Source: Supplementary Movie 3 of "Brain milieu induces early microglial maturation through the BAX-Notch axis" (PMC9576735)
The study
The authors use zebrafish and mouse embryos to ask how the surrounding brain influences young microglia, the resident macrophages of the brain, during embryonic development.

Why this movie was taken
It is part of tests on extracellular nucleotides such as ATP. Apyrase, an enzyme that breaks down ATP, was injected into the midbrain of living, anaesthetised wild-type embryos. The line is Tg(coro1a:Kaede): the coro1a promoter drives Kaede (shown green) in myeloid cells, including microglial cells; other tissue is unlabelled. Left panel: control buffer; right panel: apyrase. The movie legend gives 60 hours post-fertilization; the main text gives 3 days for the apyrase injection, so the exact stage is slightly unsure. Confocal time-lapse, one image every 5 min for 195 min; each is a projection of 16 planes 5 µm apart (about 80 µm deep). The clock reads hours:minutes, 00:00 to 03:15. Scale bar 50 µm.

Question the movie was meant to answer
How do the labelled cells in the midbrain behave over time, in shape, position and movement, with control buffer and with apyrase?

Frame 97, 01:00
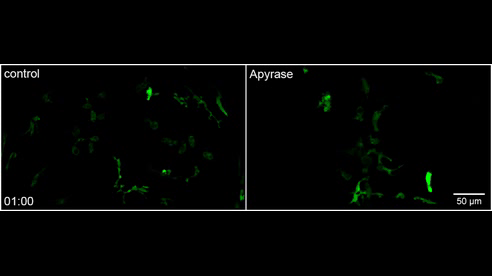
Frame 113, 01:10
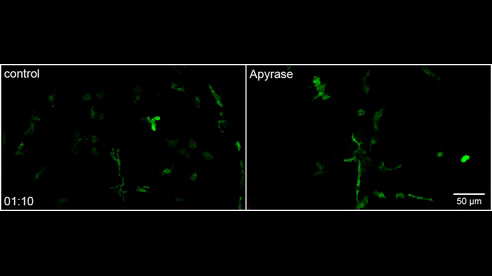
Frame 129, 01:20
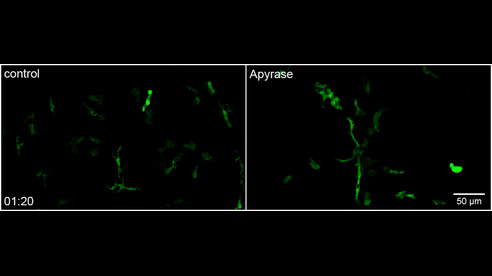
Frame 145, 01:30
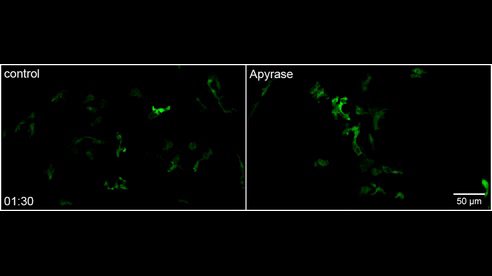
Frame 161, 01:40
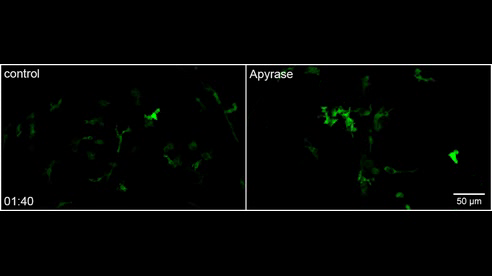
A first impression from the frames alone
One bright control cell shuttles between the same two stations for over two hours. Seen: the notes list separate trips and reversals, but in sequence the cell returns to the same short corridor, roughly 40-50 µm long. It is near one end around 01:00, 01:20-01:25, 01:50-02:05, 02:25 and 02:55-03:00, and near the other around 01:10, 01:40-01:45, 02:10-02:20, 02:45-02:50 and 03:05. Dim compact cells lie near the inner end. Inference: this looks more like a bounded patrol than free migration. A vessel, a tissue boundary or repeated signals from a neighbour could confine it. It could be a non-microglial macrophage.

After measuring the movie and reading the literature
A bright brain immune cell keeps turning back
In one control zebrafish embryo, the brightest labelled immune cell moved back and forth along one short stretch of midbrain for over two hours, without two fixed stops or a proven rhythm; patrolling of this kind by microglia is already described elsewhere in the zebrafish nervous system.

Two tests that the idea needs could not be done: nothing labels vessels, surface or cell type, and depth is collapsed into one projection. A third, contact with the dim neighbour, came out against a specific link. The claim kept is therefore narrow: 1 cell, 1 control embryo, 28 of 28 images.

That cell is the brightest in the panel. It crawls at about 4.4 µm/min, changing shape from image to image, beside round dim cells that shift slowly. From 01:00 to 03:15 it covers about 595 µm yet ends 36 µm from where it started. Its spread, about 23 µm, is less than half that of a walk built from its own steps and turns (P 0.001-0.002). Tracking without a search box gives the same result, and the tissue does not move with it. Allowing for its choice among about 12 segmented objects leaves P near 0.01-0.03. Seventy-minute stretches alone are mostly not significant.

The first reader's picture is too tidy. The range is 73 µm, not 40-50 µm. Positions form one broad spread, not two stations, and the inner turning point moves 25-35 µm deeper. A 30-min rhythm is not established (P = 0.086). Before 00:35 the brightest cell, perhaps the same one, ran about 105 µm, past the later limit.

What turns it back is untested. It comes close to a dim round cell in 10 of 28 images, but time-shifted tracks often do as well. Both cells may simply sit near the same boundary. The bright cell in the apyrase panel moves as fast and is not confined (P 0.45-0.54), which shows that the test can come out negative; one cell against one says nothing about apyrase. No clear repeat was seen in 3 other movies, where I did not run the same test.

The paper's figure of this experiment, Supplementary Fig. 3e, shows no track I can match to it. Its speed is about three times the paper's young microglia, so it may be a neutrophil or another macrophage. The nearest published case is spinal-cord microglia patrolling up and down in zebrafish (PMC4553390). What remains new is one faster midbrain example with a measured limit. Comparing all mobile control cells, then 3D tracking at 30-60 s with vessel, mpeg1 and mpx reporters, would settle whether it is unusual, what it is and what bounds it.

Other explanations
1. An unconfined fast walk that looked regular and was picked for it (about 0.25). For: post hoc choice; rhythm P = 0.086; no two stations; 4 of 5 of the 70-min windows not significant. Against: full-window P 0.001-0.002, still about 0.01-0.03 after correction for about 12 objects. The same test does not call the apyrase bright cell confined: Rg 54.3 vs 56.6 µm, P 0.45; 52.5 vs 52.4 µm, P 0.50, without one point (01:30) that I placed by guess because a check did not list it; 54.3 vs 52.7 µm, P 0.54, from 01:35 only. Its 01:05-02:45 part gives P 0.18.
2. Attraction to the dim rounded neighbour (about 0.15). For: within 10 µm of its centre in 10 of 28 images, in 4 bouts, and the inner turn deepens as the neighbour moves. Against: time-shifted tracks give 4-10 contacts, and many shifts reach 10, so the test came out against a specific link; the neighbour was placed by eye; the 03:05-03:10 approach stays 14-18 µm away; contact in depth is unknown.
3. Similar bright cells exchanging places (about 0.1). For: possible at 00:35-00:55, and steps up to 55 µm per 5 min leave identity inferred. Against: the brightest object in the whole panel is in this zone in 28 of 28 images.
4. Sample drift, repeated frames or tracker box: rejected.

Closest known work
PMC4553390 (opened by keyword) is nearest: about 30% of zebrafish spinal-cord microglia were 'patrolling up and down the spinal cord' without a trigger, at 1.5 µm/min. Same: untriggered patrol by labelled phagocytes in the zebrafish CNS. Differs: spinal cord, slower, longer range, no confinement test in the passages read. Left as new: one faster midbrain cell of unknown type with a measured projected confinement.
PMC8257581 (opened by keyword): isolated epithelial cells on 1D tracks oscillate regularly by leaving a self-attracting footprint. Same: back-and-forth in a corridor. Differs: in vitro, epithelial, regular.
PMC9386030 (opened by keyword): dock8-mutant macrophages in the yolk sac move more in close range and more slowly. Differs: mutant, other tissue.
PMC9576735, the source paper: does not describe this cell.
Other search hits: titles and openings only.

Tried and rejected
Two stations: not bimodal. Rhythm: P = 0.086. Specific contact with the dim neighbour: not above time-shifted tracks. Drift: excluded. Search-box artefact: excluded by whole-panel tracking. First tracker lost the cell at 00:40. Not run: linking of fast cells in Movie 7 (crowded, saturated), Rg in Movie 1, and Rg for the other mobile control cells, which would be the direct test of whether this cell is unusual in its own embryo.

